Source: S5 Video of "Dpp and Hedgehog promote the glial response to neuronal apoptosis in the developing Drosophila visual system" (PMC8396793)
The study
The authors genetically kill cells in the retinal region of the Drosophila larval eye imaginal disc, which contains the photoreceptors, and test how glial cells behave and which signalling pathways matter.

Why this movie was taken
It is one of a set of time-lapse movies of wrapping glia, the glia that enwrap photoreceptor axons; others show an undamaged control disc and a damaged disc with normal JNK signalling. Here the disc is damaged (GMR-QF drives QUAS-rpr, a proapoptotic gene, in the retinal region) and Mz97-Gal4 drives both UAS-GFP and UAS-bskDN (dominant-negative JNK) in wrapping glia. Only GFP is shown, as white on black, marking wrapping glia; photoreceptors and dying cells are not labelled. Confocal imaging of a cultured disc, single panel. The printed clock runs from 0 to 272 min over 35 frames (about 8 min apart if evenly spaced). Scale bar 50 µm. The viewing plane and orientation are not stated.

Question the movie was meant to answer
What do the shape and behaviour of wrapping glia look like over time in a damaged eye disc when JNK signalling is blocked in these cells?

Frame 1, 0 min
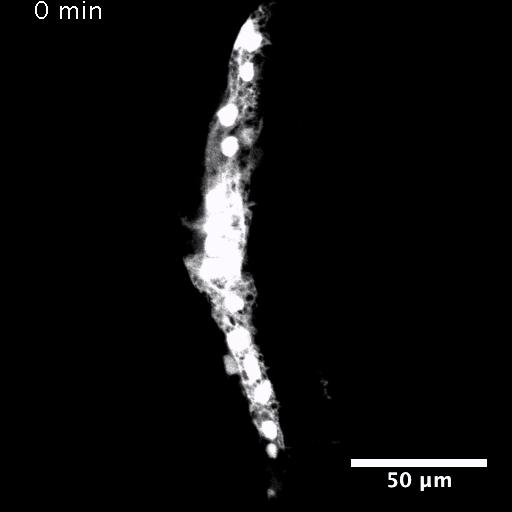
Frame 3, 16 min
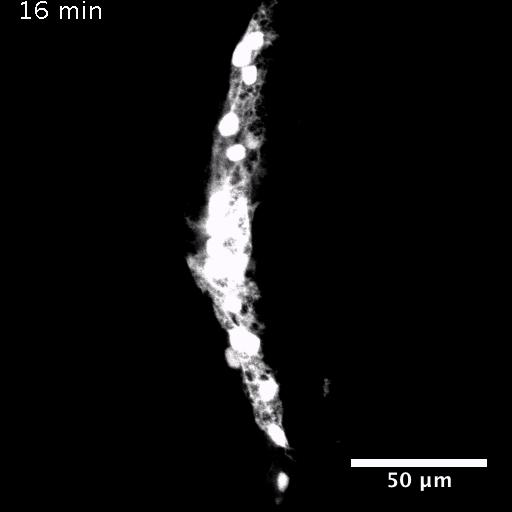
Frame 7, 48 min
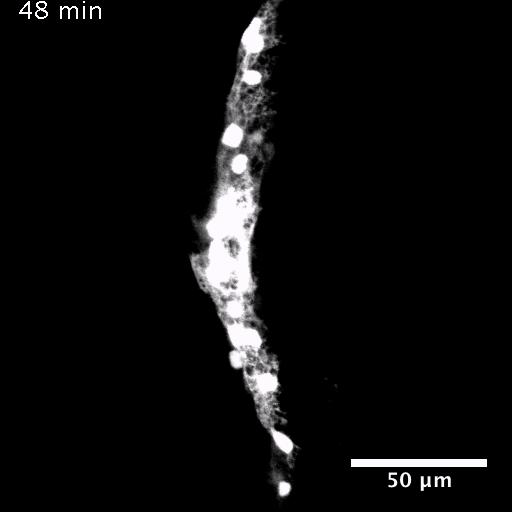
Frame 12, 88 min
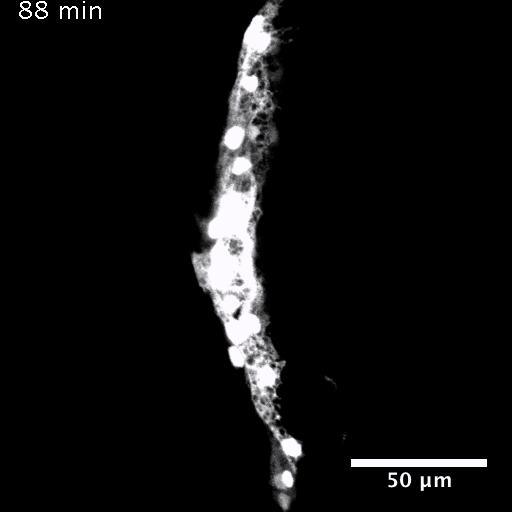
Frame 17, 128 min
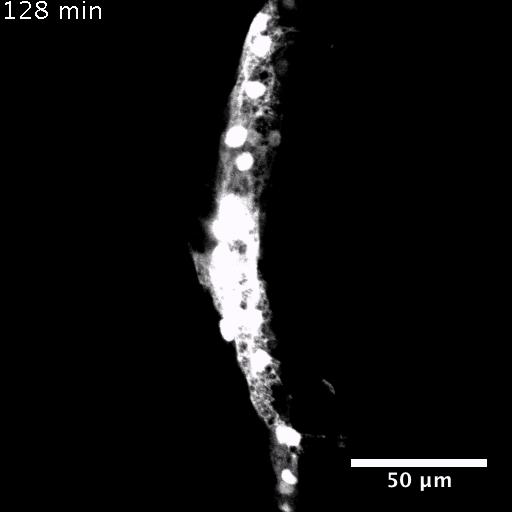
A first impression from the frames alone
Rounded spaces persist where cell bodies have left, some in single file under a bright rim. Seen: the glial cytoplasm below the cluster is pitted with rounded GFP-poor spaces from the start. They sharpen from about 72 min. From about frame 22 several lie in a row along the outer edge, bounded by a continuous bright rim. They remain after the neighbouring bodies move into the cluster. Known: glia can clear neuronal debris, and JNK supports the reactive, engulfing state in other injury settings. Inference: persistence without an adjacent body suggests spaces fixed in the process network, such as axon bundles passing through or places left by lost axons. Stalled phagosomes or vacuoles in JNK-blocked glia are the more exciting alternative. My notes found such spaces sparser in the companion movies, but each condition is one disc and the planes may differ.

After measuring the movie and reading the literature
Honeycombed glia beside dying fly eye tissue
In one damaged fly eye disc, glial cells are riddled with small dark round spaces that drift with the tissue, some recognisable for about half an hour; stained discs in the source paper show a similar honeycomb with and without JNK blocked, and a few of those spaces hold dead-cell debris.

What the spaces contain, and whether damage or JNK causes them, cannot be tested in this movie. It has one GFP channel and one disc.

What is seen: wrapping glia below the cluster are pitted with rounded GFP-poor spaces from first to last frame. Their density rises modestly, from 5.4 to about 7-8 per 100 um2, and the upper arm is equally pitted. Beside the cluster, 55 of 80 sightings in frames 20-30 lie in a narrow strip 4-10 px inside the edge, under a bright rim. The display clips just inside that strip, so the single file may be partly a window on a wider lattice.

The spaces do not stay put. They drift toward the cluster at about 0.7 um per frame, while the flank body overtakes spaces that were already there. Persistence is partial. Of 13 hand-chosen patches, 9 are recognisable after 32 min but only 5 after 48; of 105 random patches, 24 are at 32 min, with 5% expected by chance. A flow-based test found none above chance at 32 min. The undamaged and JNK-normal movies do as well: 27 of 90 and 26 of 90 patches at 30 min. So persistence is not special to JNK block.

Nor is density. The companions look smoother but are blurrier, and at matched blur the densities overlap.

The paper's stained discs give the best clue. In S21, all four damaged genotypes, including one bskDN panel with about four outlines, show spaces holding cleaved Dcp-1; four sit in file in the brk panel. S4 D' shows rows of spaces with JNK intact. Fig 4M-N shows ring-bounded compartments with debris, and S5 shows glia of JNK-normal damaged discs full of large LysoTracker bodies. Against this, few spaces per panel are outlined, Dcp-1 background is dense, and the bskDN panel is sparser than others.

My inference is a mix of debris compartments and gaps between processes, carried by the tissue (about 70%). Axon gaps remain possible (20%). Stalled phagosomes are unlikely (5%): the lattice exists with JNK intact, and in embryos blocking glial JNK left apoptotic volume unchanged, although activating it sped degradation (PMC4669801).

The nearest known result is the source paper itself. What remains new is drift and partial half-hour persistence in one disc, which is unsurprising. The authors say they did not analyse whether engulfed debris is efficiently eliminated. Answering that needs debris and lysosome labels in several equally sharp live discs per genotype.

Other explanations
(1) Axon bundles or places left by axons (about 20%). For: widths of about 1-2.6 um would suit small bundles (inference); wrapping glia ensheath axons (established). Against: in damaged discs the paper does not see axon-following processes; the undamaged movie shows more elongated fibres; some equivalent spaces hold Dcp-1. Needs an axon label; not excluded.
(2) Stalled phagosomes from JNK block (about 5%). For: some spaces persist; glial JNK activation speeds degradation in embryos. Against: lattice present with JNK intact in two fixed panels, S4 D' and S21 A'; no excess density at matched blur; no excess persistence; bskDN in embryonic glia left apoptotic volume unchanged. Needs a lysosome marker with bskDN.
(3) Culture vacuolation or display clipping (about 5%). Clipping may shape the row but cannot make moving spaces; the fixed discs argue against culture as the main cause.
(4) Spaces made by departing bodies: rejected, they precede departure.

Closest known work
Nearest: PMC8396793 (source; opened in passages and figures): same genotype, spaces with debris in fixed discs; what is left as new is only their drift and partial 32-min persistence in one live disc. PMC4669801 (opened, passages): glial JNK activation promotes degradation of engulfed particles in embryos; bskDN alone had no effect on particle volume. PMC5303877 (opened, passages): blocking TRAF4-MSN suppresses glial engulfment of axon debris in adult brain; not persistent spaces. PMC10227080 (opened, passages): LC3-associated phagocytosis promotes glial phagosome maturation in wing nerve; other pathway. PMC5360344 (opened, passages): JNK-mediated retinal glial over-migration; phagocytosis only proposed. PMC5042436 (search listing only): live imaging of retinal basal glia in culture.

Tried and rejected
Raw density difference (S5 5.1-6.2 on the whole frame, S1 2.5-3.3, S2 2.7-3.4 per 100 um2) rejected as a JNK or damage effect: image sharpness differs (0.062 vs 0.032-0.036) and the gap closes at matched blur. Dense-flow persistence fell to chance at 32 min in the lower arm, and to 0.252 vs 0.160 in the upper arm. Long single tracks (e.g. frames 3-26) not used as proof. My first hand-chosen patches (9 of 13 at 32 min) overstated persistence: random patches give 24 of 105.

